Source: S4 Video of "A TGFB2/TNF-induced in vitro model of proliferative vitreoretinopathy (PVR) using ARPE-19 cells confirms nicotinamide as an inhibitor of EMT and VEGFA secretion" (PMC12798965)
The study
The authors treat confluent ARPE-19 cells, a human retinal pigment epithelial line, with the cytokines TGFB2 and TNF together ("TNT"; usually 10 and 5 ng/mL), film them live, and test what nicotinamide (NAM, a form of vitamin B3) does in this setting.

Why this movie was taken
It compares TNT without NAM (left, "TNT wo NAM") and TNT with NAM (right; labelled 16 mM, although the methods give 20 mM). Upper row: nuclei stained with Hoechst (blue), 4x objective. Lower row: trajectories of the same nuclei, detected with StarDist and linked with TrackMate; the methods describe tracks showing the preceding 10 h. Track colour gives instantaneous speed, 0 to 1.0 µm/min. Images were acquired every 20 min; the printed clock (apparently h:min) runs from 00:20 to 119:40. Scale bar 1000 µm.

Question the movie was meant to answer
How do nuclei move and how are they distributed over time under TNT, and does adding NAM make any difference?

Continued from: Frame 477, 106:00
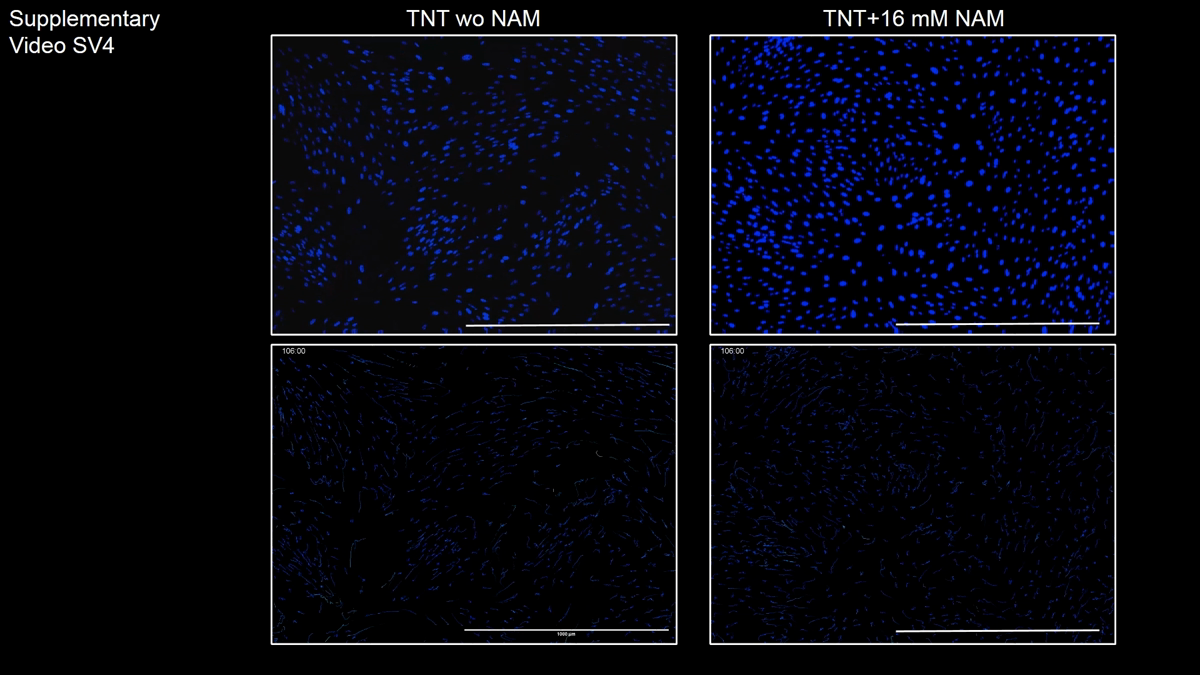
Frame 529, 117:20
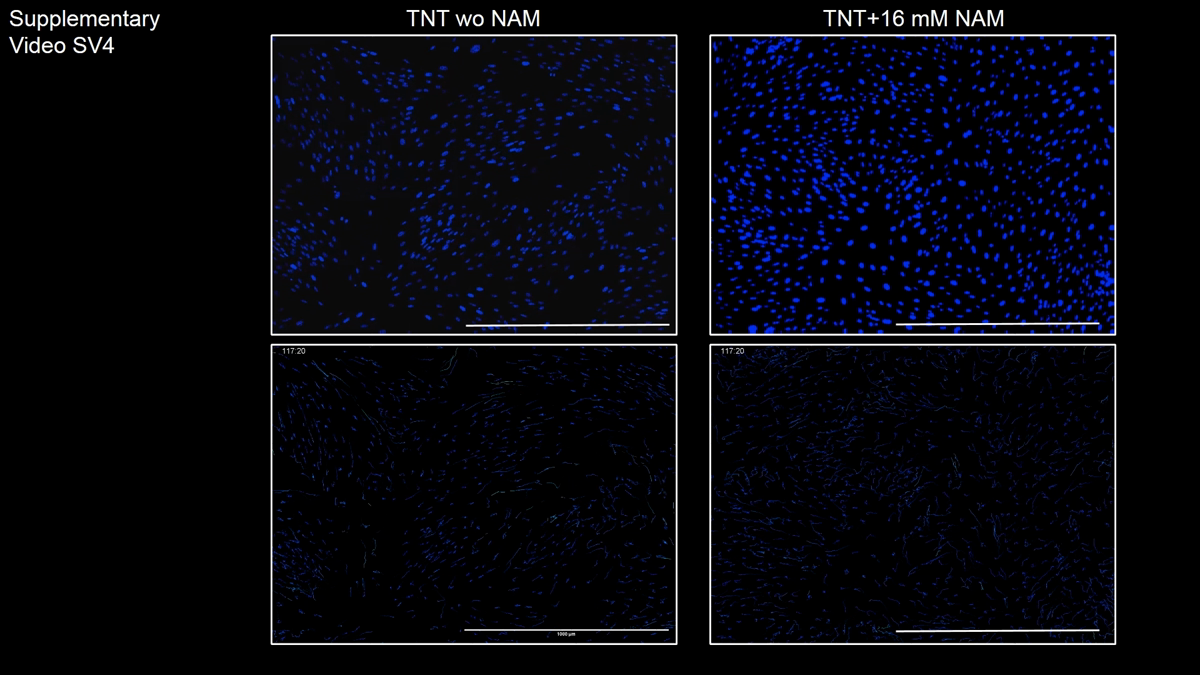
With NAM, the cells are gathering in more places, but they are not clearly moving faster. At the lower-right edge, nuclei pack into a dense cluster, part of which is carried into view as the whole field continues to slip sideways. Left of centre, the crowded patch tightens into slanting files, and cells near the centre draw into an oblique group with a nucleus-poor patch below it. Tracks look longer and often parallel, yet once the field shift is discounted the cells gain about 30 µm in 10 h, as at 106:00. Local crowding after renewed division, cumulative cytokine signalling or slow NAM consumption could each favour this gathering.

Without NAM, cells mostly hold a quieter pattern. The lower cluster persists but loosens, the lower-right group spreads toward it, and a clearer space opens at upper right. Only scattered tracks are long or bright, and the typical 10 h gain has fallen to about 30 µm.

Motility is now similar in both cultures because the cells without NAM have slowed to match, not because restraint has been lifted. The NAM nuclei remain more evenly spaced overall, so NAM has limited regrouping to small local groups. The lack of an untreated control still limits that reading.

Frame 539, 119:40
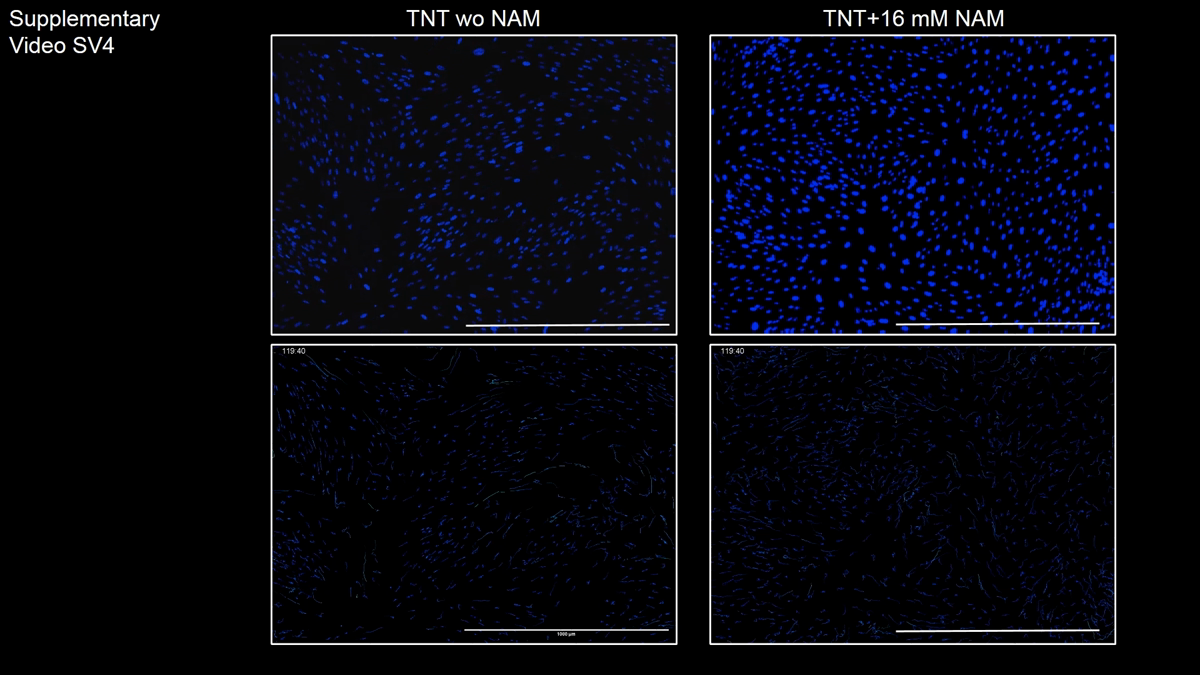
Neither population reorganises much in these last 140 minutes, so the regional groupings outlast this short interval even though the cells still shift. With NAM, cells near the centre close up slightly into a short oblique file beside the nucleus-poor patch, while the slanting files left of centre blur into a broader crowd. The dense cluster at the lower-right edge holds. Without NAM, the lower cluster and the open spaces around it persist, with only small changes in spacing. Most of each 10 h track history overlaps with the previous frame, so the similar tracks cannot exclude a recent change in speed.

Overall, cells without NAM accelerated, repeatedly rebuilt clusters and then slowed to below their starting speed, whereas cells with NAM slowed within the first half day and stayed slow, gathering only into small groups late. NAM probably dampens protrusion, adhesion turnover or traction, but nuclei cannot identify which. Nuclei with NAM increased by roughly half, against about a third without it, so cell loss is not the cause. Crowding is an unlikely cause too, because for the first days cells with NAM moved only about a third to two-thirds as fast as cells without it where local density was the same.

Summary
ARPE-19 cells exposed to TGFB2 and TNF behave as a mobile, cohesive population that repeatedly gathers, separates and reconnects. Without NAM, scattered cells were crawling individually by 03:40, streaming locally by 16:20 and linked into a coarse network around nucleus-poor spaces by 36:40. Typical speed, averaged over 2 h, rose from about 0.14 to 0.21 µm/min between 24 and 42 h, then declined steadily to 0.07. Clusters and strands kept turning over: bridges retracted at 53:00, reformed at 62:00 and retracted again at 71:20. Probably, adhesion and actomyosin traction gathered the cells while continued crawling remodelled the groups, but nuclei show neither force nor junctions. From about 81:00 the groups spread and the gaps filled.

With NAM, cells started with equal movement, slowed within 12 to 18 h to about 0.06 µm/min and stayed at 0.06 to 0.09. They nevertheless divided: nuclei rose from about 550 to 860, against about 510 to 670 without NAM. Their spacing became more even until about 81:00, then small local groups formed. NAM therefore appears to restrain migration throughout, without blocking proliferation.

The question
Under TNT alone, nuclei travel along long, locally parallel tracks, gaining about 80 µm in 10 h around 36:40 to 42:00, and become unevenly distributed into clusters and strands. With NAM they gain about 27 µm at that time and stay widespread and evenly spaced. By 119:40 net movement is similar, about 27 to 30 µm in 10 h, because cells without NAM slowed. The longer, parallel late tracks with NAM come largely from a sideways slip of the whole field, not from renewed migration.

The movie answers the question well for this pair of fields. Starting numbers differ by only about 10%, and cells with NAM move more slowly at matched local density for the first days, so crowding is an unlikely explanation. But one field per condition is shown, and there is no TNT-free culture here. The authors' companion film, of several-fold denser cultures after three days of treatment, shows untreated cells moving less than TNT-treated ones and not aggregating.

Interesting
First, clusters without NAM are replaceable, yet one central nucleus-poor space outlasts many of them, from about 47:20 to 92:40, before closing. Cohesive tension or altered matrix might keep it open. I am confident of the persistence, not the cause. In adult human RPE, aggregation under TGFB1 and TNF appeared to depend on contraction (PMC6499805). Traction microscopy, matrix staining and myosin inhibition would test this here.

Second, cells with NAM combine low motility with division, filling the early gaps and spacing out evenly (00:20, 36:40, 71:20) before modest late gathering. Inhibition of ROCK, a kinase NAM can inhibit in stem cells (PMC8235863), could reduce traction without stopping division, but that is a guess. Density-matched cultures, a ROCK inhibitor, division tracking and NAM replenishment would test it.

Third, nuclei elongate in both cultures, earlier and further without NAM: the median length-to-width ratio rises from about 1.35 to 1.6 by 36:40 and 1.7 at the end, against 1.3 to 1.6 with NAM, mostly late. This could mean that NAM delays mesenchymal cell elongation. Nuclei without NAM also dim, while those with NAM vary more in size; confidence in these last two is low, since magnification and display affect both. Lamin and actin staining, calibrated Hoechst measurements and EdU labelling would test it.

